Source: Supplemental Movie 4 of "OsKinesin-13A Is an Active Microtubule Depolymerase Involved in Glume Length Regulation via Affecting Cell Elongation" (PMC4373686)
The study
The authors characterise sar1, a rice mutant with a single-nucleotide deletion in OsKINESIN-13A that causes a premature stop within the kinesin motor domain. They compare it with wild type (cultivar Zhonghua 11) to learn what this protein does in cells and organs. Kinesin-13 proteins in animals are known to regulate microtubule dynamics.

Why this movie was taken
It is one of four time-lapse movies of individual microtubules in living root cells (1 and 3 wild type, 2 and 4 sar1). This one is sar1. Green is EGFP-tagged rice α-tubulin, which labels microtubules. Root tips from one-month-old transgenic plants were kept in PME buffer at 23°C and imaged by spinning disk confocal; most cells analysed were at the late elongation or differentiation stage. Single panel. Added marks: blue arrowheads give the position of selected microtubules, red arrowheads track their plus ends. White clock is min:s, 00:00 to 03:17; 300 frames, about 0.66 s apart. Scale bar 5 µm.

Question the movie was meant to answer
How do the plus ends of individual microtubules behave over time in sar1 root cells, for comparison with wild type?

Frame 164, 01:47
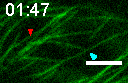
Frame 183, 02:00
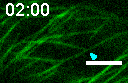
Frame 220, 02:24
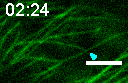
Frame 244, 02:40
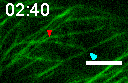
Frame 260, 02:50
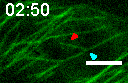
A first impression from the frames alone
The outer arch microtubule may be treadmilling: it grows at one end while its trailing part disappears. Seen: at the start this strand runs from the arch's apex out to the edge of the field. After the opposed arm is lost, its leading end grows several micrometres toward the bundle. From about 01:46 to 02:26 its opposite part, which had reached the edge of the field, becomes faint, and later frames show a segment lying mostly on the bundle side of its original position. The notes follow only the leading end. Established: plant cortical microtubules can move by plus-end growth combined with loss from a free minus end. Inference: this polymer may have been released at its minus end and be treadmilling. In sar1 that would show that trailing-end loss does not require intact OsKinesin-13A. The trailing end is dim, so loss of focus on a curved cell surface is the main rival.

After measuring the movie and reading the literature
Lost microtubule tail fades outward, not by treadmilling
In one rice mutant root cell a microtubule strand grows at its front while most of the signal behind it disappears, but that signal is lost in the direction opposite to treadmilling, so ordinary shrinkage of an overlapping or cut filament is more likely.

The first reader proposed that the outer arch microtubule treadmills, growing toward the bundle while its rear part disappears. This rests on one event in one cell, and the tests against it are given with their limits.

The strand was first misread. At the start an arm from the field edge meets a diagonal arm at a vertex near (108,17), with nothing left of it. Only from about frame 42 does a strand emerge there and extend leftward to meet the bundle-side arm. After that arm is lost, the left tip advances about 0.8 µm in 28 s. The edge arm dims abruptly at frames 173-181.

Treadmilling needs the rear end to move inward from the field edge. The loss instead begins beside the vertex and runs outward, in 5 of 5 column subsets and 4 of 4 background treatments, at about 11-17 µm/min. The method recovered injected fronts of either direction. The speed overlaps the sar1 shrinkage rate in Table 3. Neighbouring strands do not fall comparably, and the strand's right brightness edge then stays put, 0.12 ± 0.34 µm/min.

Several results cut against a tidy story. A ridge persists on the same line at about 40% of the earlier signal. The apparent rear end may therefore be only a drop in brightness, with the strand still running dimly to the edge. That makes a clean cut less likely and overlapping or branched polymers, one of which shrank, more likely. With a wide measuring band, outward loss beats simultaneous dimming only slightly. The region dims briefly at frames 181-200, and without depth information a focus change remains possible. Rear-end loss below about 0.55 µm/min is not excluded.

Seen are the front growth, the dimming and its order. Polarity, cutting and any role of OsKinesin-13A are untested, because only tubulin is labelled.

Slow end retreat does occur elsewhere: 0.61 ± 0.07 µm/min at the diagonal's lower end and 0.30 ± 0.02 µm/min at one strand end in Movie 2, also sar1. These are two ends of unknown polarity, with no wild-type measurement, so nothing follows about the mutant.

The paper tracks plus ends of selected microtubules; Figure 6D follows a different microtubule in this movie. The nearest opened paper describes lagging halves shrinking from exposed plus ends after crossover severing; branch release and treadmilling are also known. No similar event was seen by eye in three other movies. What remains is one unmarked example of known behaviour, of low interest.

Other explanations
1. Treadmilling of this strand (first reader), about 8%. For: front grows, signal behind falls. Against: loss runs outward; brightness edge then static. Minus-end loss slower than about 0.55 µm/min is not excluded. Deciding test, not possible here: a bleach mark or minus-end marker.
2. Focus change or lateral displacement, about 17%. For: residual ridge, regional dip at f181-200, weak wide-band result. Against: no displaced ridge appears within 9 px either side, controls do not fall, the arm does not recover with the region. No z-stack, so it cannot be closed.
3. Single polymer cut at the vertex versus separate or branched polymers: both inside the 70% family. A cut predicts full loss of the arm, which is not seen. Branching or overlap predicts a remnant, which is seen, but also a rise in arm signal if the second polymer arrives along the arm; the rise is only partial.
4. Bleaching, about 1%: adjacent strands stable.
The remaining few percent are unknown.

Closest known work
Nearest: PMC10095862 (opened), a review: katanin severs crossing microtubules at crossovers and lagging halves are largely depolymerised from exposed plus ends. Same: loss running away from a junction. Differs: Arabidopsis, markers, defined cuts; here tubulin only, and a remnant persists.
PMC8211667 (opened): branch nucleation at about 40°, katanin release, slowly shortening minus ends and treadmilling after release. Same: strand born at a junction. Differs: no measurable rear retreat here.
PMC10756542 (opened): SPIRAL2 limits new minus-end dynamics.
Shaw et al. 2003 (treadmilling) seen only as cited; PMC10980349 could not be opened.
Left as new: only one unmarked example in a rice sar1 root cell.

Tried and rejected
An erf fit of end positions was poorly conditioned and crashed; replaced by two-level edge fits. The edge fit for the diagonal's upper end failed because another strand overlaps it, so step times were used. The a check fit of the early left tip also stuck near x=103; a check step times were used. The second faint strand's kymograph was too weak. Movie 2 edge tracking crashed and was replaced. A check failed on an import. My first preference for a clean cut was dropped after the perpendicular profile showed a persistent ridge. The residual-only bootstrap of a check, which gave no spread, was replaced by a block and column bootstrap.

